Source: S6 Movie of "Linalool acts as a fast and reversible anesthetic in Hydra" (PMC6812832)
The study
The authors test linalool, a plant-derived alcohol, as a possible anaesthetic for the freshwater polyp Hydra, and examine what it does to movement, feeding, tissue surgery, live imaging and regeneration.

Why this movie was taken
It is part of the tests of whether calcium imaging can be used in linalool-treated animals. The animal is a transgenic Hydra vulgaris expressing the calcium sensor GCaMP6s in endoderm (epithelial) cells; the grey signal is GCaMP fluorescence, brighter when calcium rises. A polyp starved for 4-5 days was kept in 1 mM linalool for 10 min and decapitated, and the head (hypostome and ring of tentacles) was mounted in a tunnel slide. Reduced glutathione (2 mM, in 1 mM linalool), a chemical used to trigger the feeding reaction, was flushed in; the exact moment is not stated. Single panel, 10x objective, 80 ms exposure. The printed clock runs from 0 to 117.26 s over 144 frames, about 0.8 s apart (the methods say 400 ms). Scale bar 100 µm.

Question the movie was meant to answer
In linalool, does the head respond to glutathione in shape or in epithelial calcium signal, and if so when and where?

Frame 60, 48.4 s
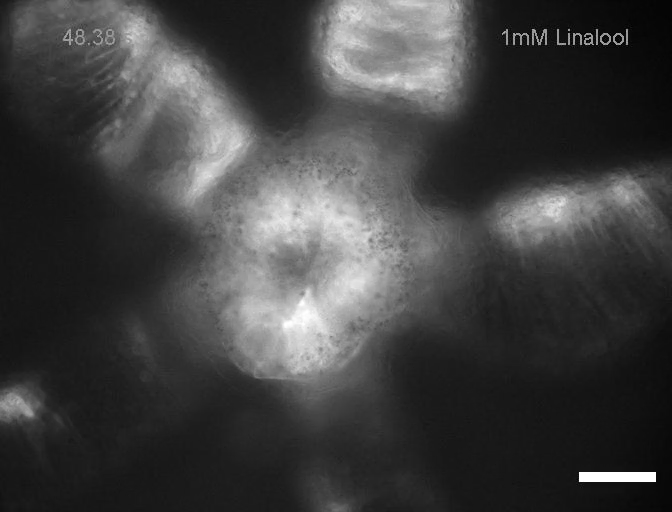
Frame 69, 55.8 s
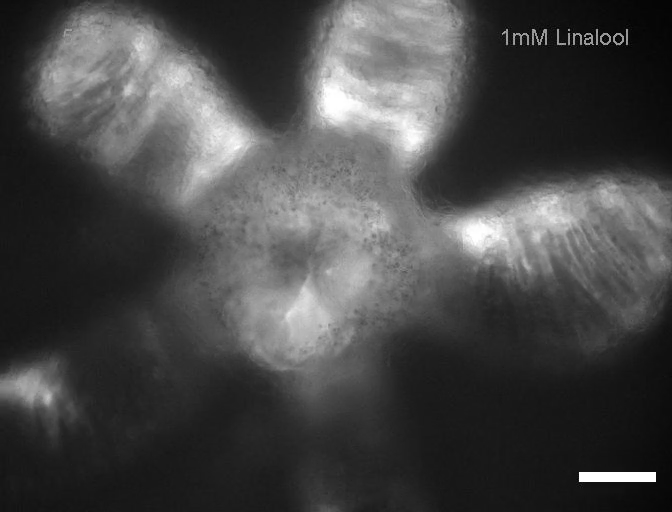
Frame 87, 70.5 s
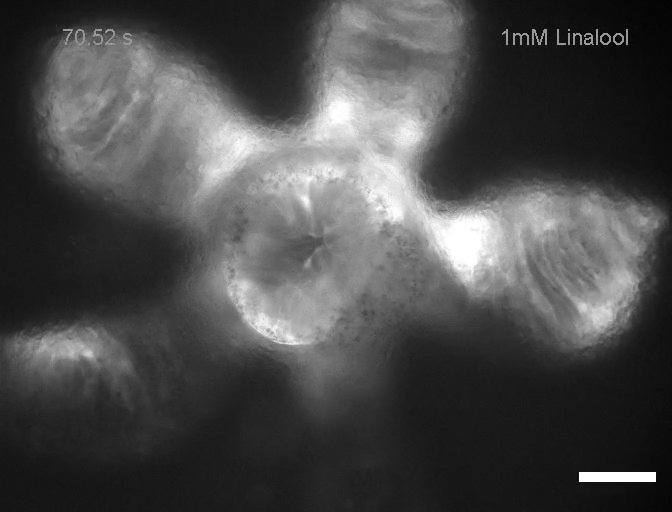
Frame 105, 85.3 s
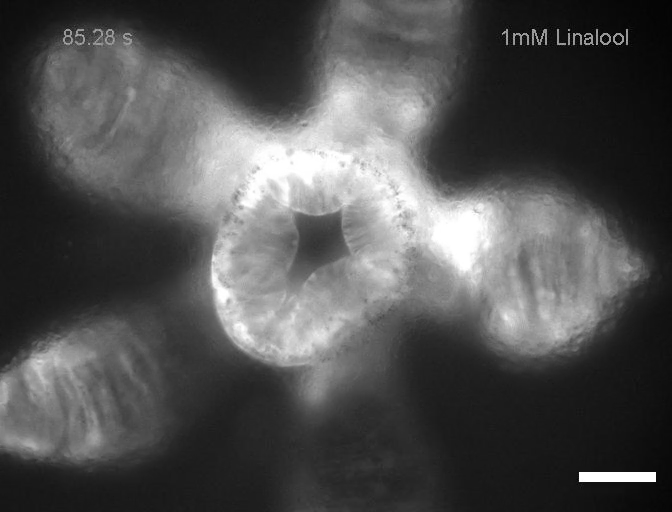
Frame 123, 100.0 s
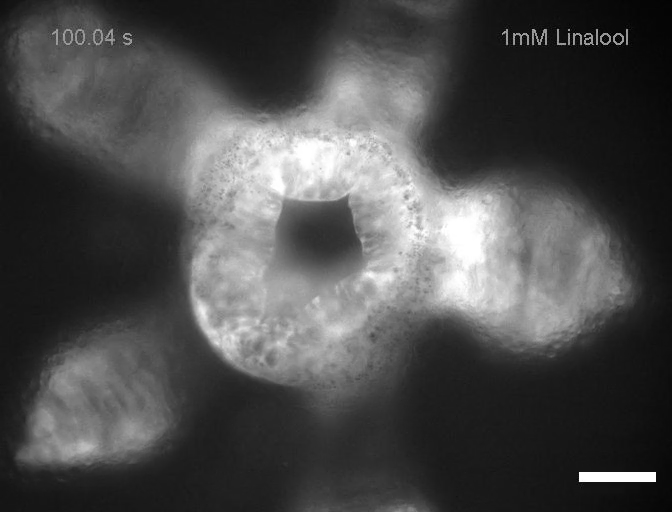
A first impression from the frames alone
The brightest endoderm sits in a narrow waist at the tentacle base, like a sphincter closing the tentacle off. Seen: from about 52-56 s the strongest GCaMP signal in the head is a compact knot where this tentacle narrows to join the head, while the tentacle beyond it is swollen and pleated. The neighbouring base shows separate bright spots near its two sides, as a ring seen from the side might. After about 90 s the knot broadens, spreads along the proximal tentacle and the waist looks wider. Established: endodermal myonemes run around the circumference. Inference: endoderm at the base may contract as a local ring, sealing the tentacle lumen from the head cavity so that fluid trapped beyond it swells the tentacle. The notes treat the bright base as general activation and do not link it to the waist. Bunched tissue or focus could make both the brightness and the narrow look.

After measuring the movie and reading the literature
Bright tentacle base shows no closing ring
In one Hydra head, the glowing knot at a tentacle base appears as a slow calcium front moves in along the tentacle, and in three of three tentacles measured the neck does not tighten as it brightens, although whether fluid can still pass was never tested.

Two tests that would settle this cannot be run on the file: lumen flow at the base, and GCaMP against a calcium-insensitive reference. What follows concerns one head.

As glutathione acts on the linalool-treated head, the right tentacle acquires a blazing knot at its base, and the top tentacle two bright spots. The first reader proposed a sphincter that traps fluid and swells the tentacle. The brightness is real, outshining the hypostome from frame 68, though it clips.

The narrow waist is mostly an illusion. With display gain, the unlit half of the right tentacle lies beside the lit flank: at frames 58-64 only 41-66 px of a 162-178 px base are lit. A mild neck exists before any signal. In 3 of 3 tentacles measured it does not narrow while the base brightens, and in the right one a synthetic 10% squeeze would have been detected. Glare could hide a smaller change.

Some measurements favour the first reader. The top neck later narrows about 9%, although its signal is then falling and its shaft narrows too. The upper-left shaft widens from 157 to 184 px while its base is bright, although that tissue is lighting up in place. The top base lights almost at once, as a ring would. Against a seal, the right shaft does not widen and its distal size proxy falls 24% as the tip retracts, tilt permitting; and the right base lights one flank 34 s before the other.

The simpler account is a moving front. In 3 of 5 tentacles signal enters distally and runs towards the head, about 10 um/s in the two timed. The upper-left tentacle disagrees, starting with a proximal patch at about 10 s, and the bottom one is unreadable. I therefore claim the front only for the tentacles counted.

Why the base is brightest is inferred. The right base is about twice as bright as its shaft at rest, and its fold rise, a clipped floor of 8, is not shown to exceed the flank's 19; the top spots, however, rise slightly more than their shaft. In S5 a structural endodermal marker is brighter at both sampled bases than at the hypostome in the first frame, but at only one of two in the last. Crowding is too small outside the clipped area and untested inside it.

The paper says only that calcium waves could be observed. Nearest other work concerns channels at the tentacle base and nerve-free, circular-muscled tentacle endoderm. What is left as new is direction and rough speed in one animal, worth a modest second look.

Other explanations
1) Local ring sealing the tentacle. FOR: circular endodermal muscle processes in tentacles (PMC10942621); a static neck; top base near-synchronous with fold rise slightly above shaft; top neck narrows about 9% late, and the upper-left shaft widens. AGAINST: no narrowing during the rise in 3 of 3 necks; 34 s lag across the right base; right tentacle already wide before its knot; right distal size proxy falls 24%, tilt not excluded. Flow test impossible here. 0.07 for a seal; 0.15 for circular tone without closure.

2) Tissue bunching alone. FOR: ridge spacing falls 20 to about 16 px; base brighter at rest. AGAINST: proximal intensity rises 93 to 249 (frames 62-88); rise times are graded. Tracking fails in the clipped area, where spacing grew instead (27 to 50 px), so crowding there is untested. 0.1 as sole cause; likely contributory.

3) Focus, display or splice. AGAINST: no duplicated frames, no late jump; outlines visible before lighting. FOR: the image softens late (sharpness 2.3 to 1.6). 0.05 as sole cause.

4) Two top spots as a glowing tube seen edge-on. Fits as well as a ring; undecided.

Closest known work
Nearest: PMC6812832 (opened), the same movie. Same: calcium waves during mouth opening in linalool, in one clause. Left as new: only their direction and rough speed in this one head.
PMC4212090 (opened passages): RFamide-gated channels in epitheliomuscular cells at the tentacle base; a blocker delays tentacle movement. Same place; differs in being expression and behaviour, not calcium or closure.
PMC10942621 (opened passages): circular endodermal muscle processes and no nerve cells in tentacle endoderm; anatomy only.
PMC7452734 (opened passages): muscle GCaMP during contraction bursts in whole animals, not this event.
No search hit described a calcium-driven tentacle-base sphincter; titles and abstracts of open papers only. Szymanski & Yuste and Carter et al. were not read.

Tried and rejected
Maximum-gradient edges slip to the signal front at frames 68-88; replaced by a fixed-fraction outline with a synthetic squeeze test and applied to two more tentacles. Optical-flow strain rejected inside the clipped knot. Bright-threshold width follows signal, not shape. My first claim that signal runs inward in "each" tentacle was rejected: 3 of 5, one against, one unreadable. S3 and S8 gave no usable base signal.

